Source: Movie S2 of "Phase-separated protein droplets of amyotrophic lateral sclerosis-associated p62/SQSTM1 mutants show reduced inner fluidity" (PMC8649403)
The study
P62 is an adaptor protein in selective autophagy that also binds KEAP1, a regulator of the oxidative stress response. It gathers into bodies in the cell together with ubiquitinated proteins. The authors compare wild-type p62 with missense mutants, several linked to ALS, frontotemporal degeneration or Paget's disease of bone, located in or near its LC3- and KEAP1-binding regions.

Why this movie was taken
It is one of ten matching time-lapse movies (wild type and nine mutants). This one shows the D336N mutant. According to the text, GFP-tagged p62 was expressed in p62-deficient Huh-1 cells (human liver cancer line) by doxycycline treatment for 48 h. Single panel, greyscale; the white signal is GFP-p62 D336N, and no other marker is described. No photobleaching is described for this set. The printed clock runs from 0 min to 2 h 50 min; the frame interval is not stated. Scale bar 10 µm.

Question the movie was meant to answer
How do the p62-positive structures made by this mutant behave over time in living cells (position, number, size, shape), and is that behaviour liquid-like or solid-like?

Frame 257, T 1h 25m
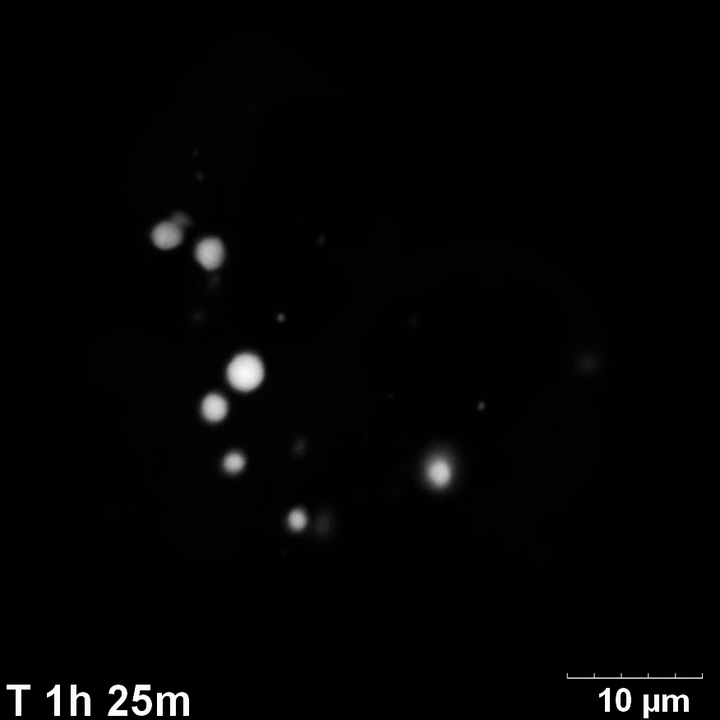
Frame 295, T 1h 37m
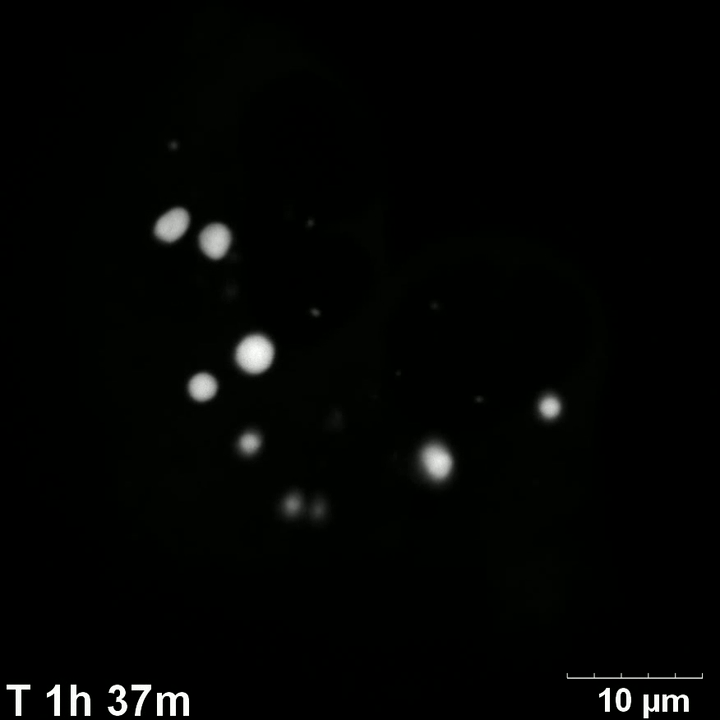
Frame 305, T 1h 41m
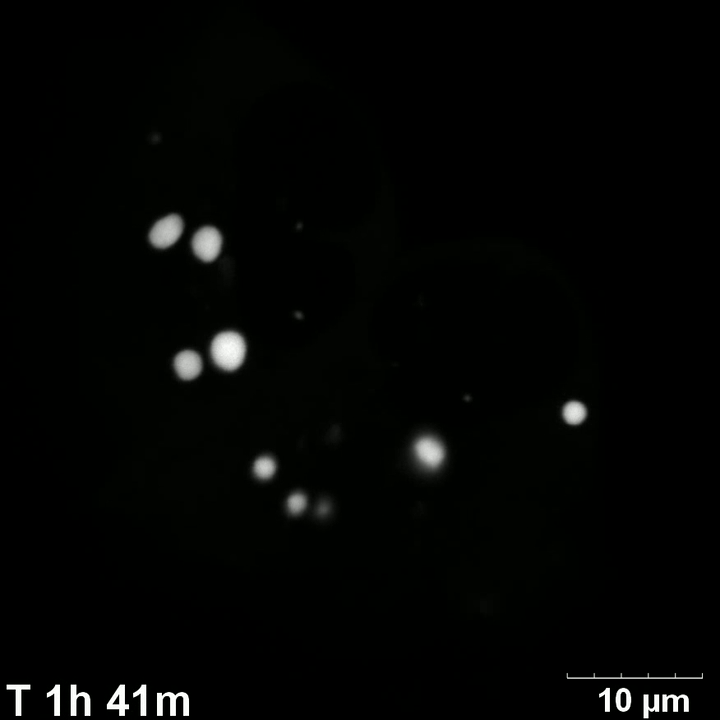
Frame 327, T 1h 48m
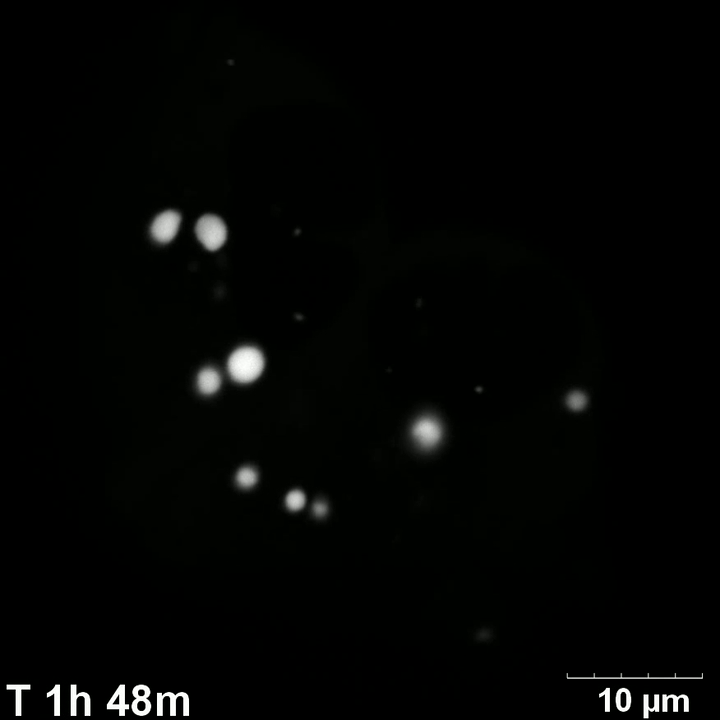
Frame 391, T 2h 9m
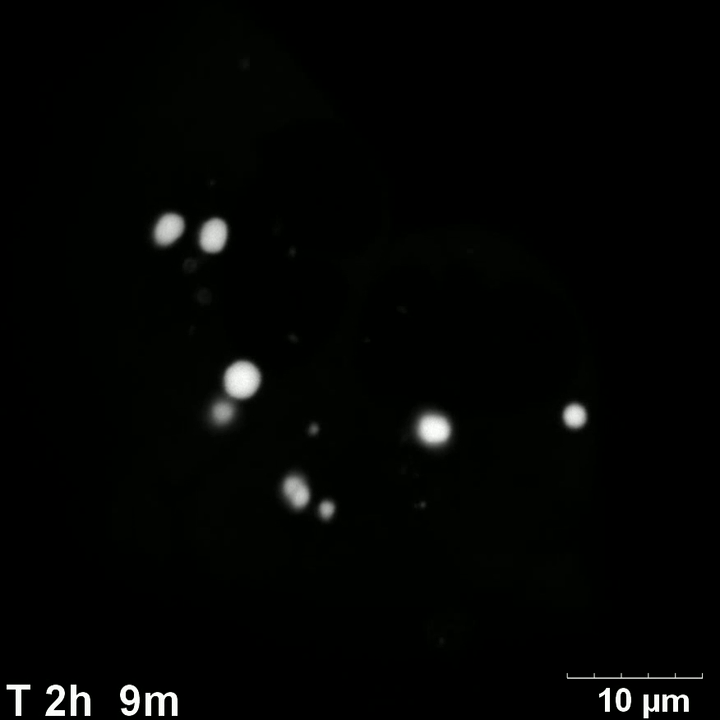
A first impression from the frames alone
Two fusion products in one cell relax very differently: the smaller stays oval for over 70 min, the larger rounds in about 10 min. Frames: the row product becomes one smooth outline by frame 292-295. It still looks oval at frames 321, 365, 415, 452 and 495, often with its long axis near the original fusion axis. The pair product is larger, yet it goes from shoulder (frame 481) to mild oval (frames 509-511) within about 10 min. Knowledge: for one simple liquid, rounding time scales with radius, so the smaller body should round first. Inference: the bodies differ in viscosity, age or composition, or the row is held out of shape by membrane, vesicles or cytoskeleton. The row's right body is also persistently oval without any seen fusion, which favours a local cause. A fixed material class per body is less certain, because aspect ratio wavers and tilt is unknown.

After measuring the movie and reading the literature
Some p62 droplets become oval, round, oval again
In one living cell, two neighbouring p62 droplets beside a nucleus kept changing between oval and nearly round for hours, one of them without any merging seen, so the oval shape of a merged droplet there cannot by itself be read as a sign of stiffer material.

What could not be tested comes first. The movie is a single plane with only p62 labelled, so neither the true 3D shape nor any force is seen. For the left row body, the one the finding is about, the available test does not separate stretching from tilt.

Droplets of one simple liquid should round up after merging, smaller ones sooner. Of three fusions that could be timed in this cell, two products rounded and one, in the upper row, did not settle. I tracked them in all 361 unique images, about 30 s apart. The larger pair product relaxes with a time constant near 7 min and is nearly round after about 20 min. The lower product takes about 5 min. The row product, smaller than the pair product, is still at aspect ratio 1.4 some 15-20 min after joining. So the contrast just after fusion is real.

The longer claim fails. By about 25 min the row product is back in its own pre-fusion range. It becomes oval again near 152 min and is almost round at 170-175 min. Both row bodies were already oval at other times, and the right one swings between 1.04 and 1.44 with no fusion seen, while three comparison bodies stay at 1.05-1.09. A small lower body and a defocused two-lobed body are less round. Passive relaxation does not explain shapes that elongate again. In the right body the short axis shrinks as the long axis grows, as in stretching, though turning of a flattened body is not excluded.

Of three other movies opened, one repeats this clearly: a D337E product cycles between about 1.35 and 2.4 along a roughly fixed axis. Its cell holds several mildly oval bodies, so the round contrast there is one body. A wild-type body also swings, but it is irregular and near the frame edge, so small mergers may contribute. The P348L pair is not a fused droplet and does not count.

I favour local, changing forces or contacts (about 55%). A material difference remains open: wild-type fits show that relaxation times vary within one field, row bodies are dimmer, and D336N droplets recover incompletely after bleaching. The two row bodies do not change together (r = 0.15), which argues against one shared squeeze.

The paper uses these movies only to say that droplets move and fuse; its shape data are from fixed cells. The nearest opened paper links elongated stress granules to gaps among microtubules. What is left as new is the repeated elongation of p62 droplets in live cells, in two movies. 3D imaging with microtubule and membrane markers, and nocodazole, would decide.

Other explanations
1. Intrinsic difference in viscosity, age or composition: about 20% as the main cause. For: the early row decline is slower than the two-event tau/R scale predicts; row bodies are dimmer (about 165-200 against about 235 grey levels); FRAP of D336N is reduced and variable; p62 bodies are described as gels; and in wild type one body's successive fusions give tau 5.2 then 18.5 min for a product only slightly larger (areas 2171 and 2600 px), so relaxation rate does vary within a field. Against: ovality before fusion and renewed elongation; row neck filling about 7-8 min against about 5 min for the pair, not a tenfold gap.
2. Tilt or turning of a non-spherical body: about 20% as the main cause, and likely part of the left body's rounding at 112-118 min, when projected area also fell. It would still need a lasting non-round body.
3. Membrane wetting or autophagosome wrapping: a form of the local-contact explanation, included in its 55% and untested. Ring-like faint objects lie near the row; lower LC3B localisation of D336N does not favour it.
4. Unresolved second body, undetected small fusions, focus or segmentation: about 5%. Row outline is smooth (solidity 0.97) and the same measure returns about 1.05 for round bodies and detects the visible fusions.

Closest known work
Nearest, PMC9106579 (opened, passages): elongated stress granules match elongated gaps in the microtubule network, read as filaments deforming droplets. Same: cytoplasmic droplets held out of round, with a local cause proposed. Differs: fixed cells, filaments imaged, stress granules; no droplet followed through fusion.
PMC10191439 (opened, passages): live stress granules have a non-spherical base shape and very variable mechanics. Differs: small fluctuations, not swings over tens of minutes.
PMC7782522 (opened, passages): Huh-1 p62 bodies are low-liquidity gels, spherical, occasionally fusing. PMC5939046 (opened, passages): p62 bodies spherical, fuse, slow FRAP. No re-elongation in the passages read of either.
PMC8514506 (abstract only): condensate fusion depends on shear relaxation. PMC13270050 (abstract only): p62 bodies can become gel-like.
Left as new: only the live record that p62 droplets at one site in one D336N cell, and one D337E product, elongate again after relaxing.

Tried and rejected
A row time constant: rejected, window-dependent (12 to 49 min) because shape rises again. Rigid prolate tilt: disfavoured for the right row body and the D337E product, not excluded for the left body. Common squeeze: row AR correlation 0.15. One universal tau/R: not supported, since automated wild-type fits range widely (for example 5.2, 10.5 and 18.5 min for the large bodies) and include noisy or false events. P348L as a repeat: withdrawn, it is an unfused or barely fused pair. Wild type as proof that no mutation is needed: withdrawn to 'possible'. D337E 'others stay round': narrowed; one comparison body has median 1.08, while several others have medians 1.14-1.28 and a second body also becomes elongated (1.21-2.13). Literature searches found no report of repeated p62 droplet elongation; a limited search of open papers.

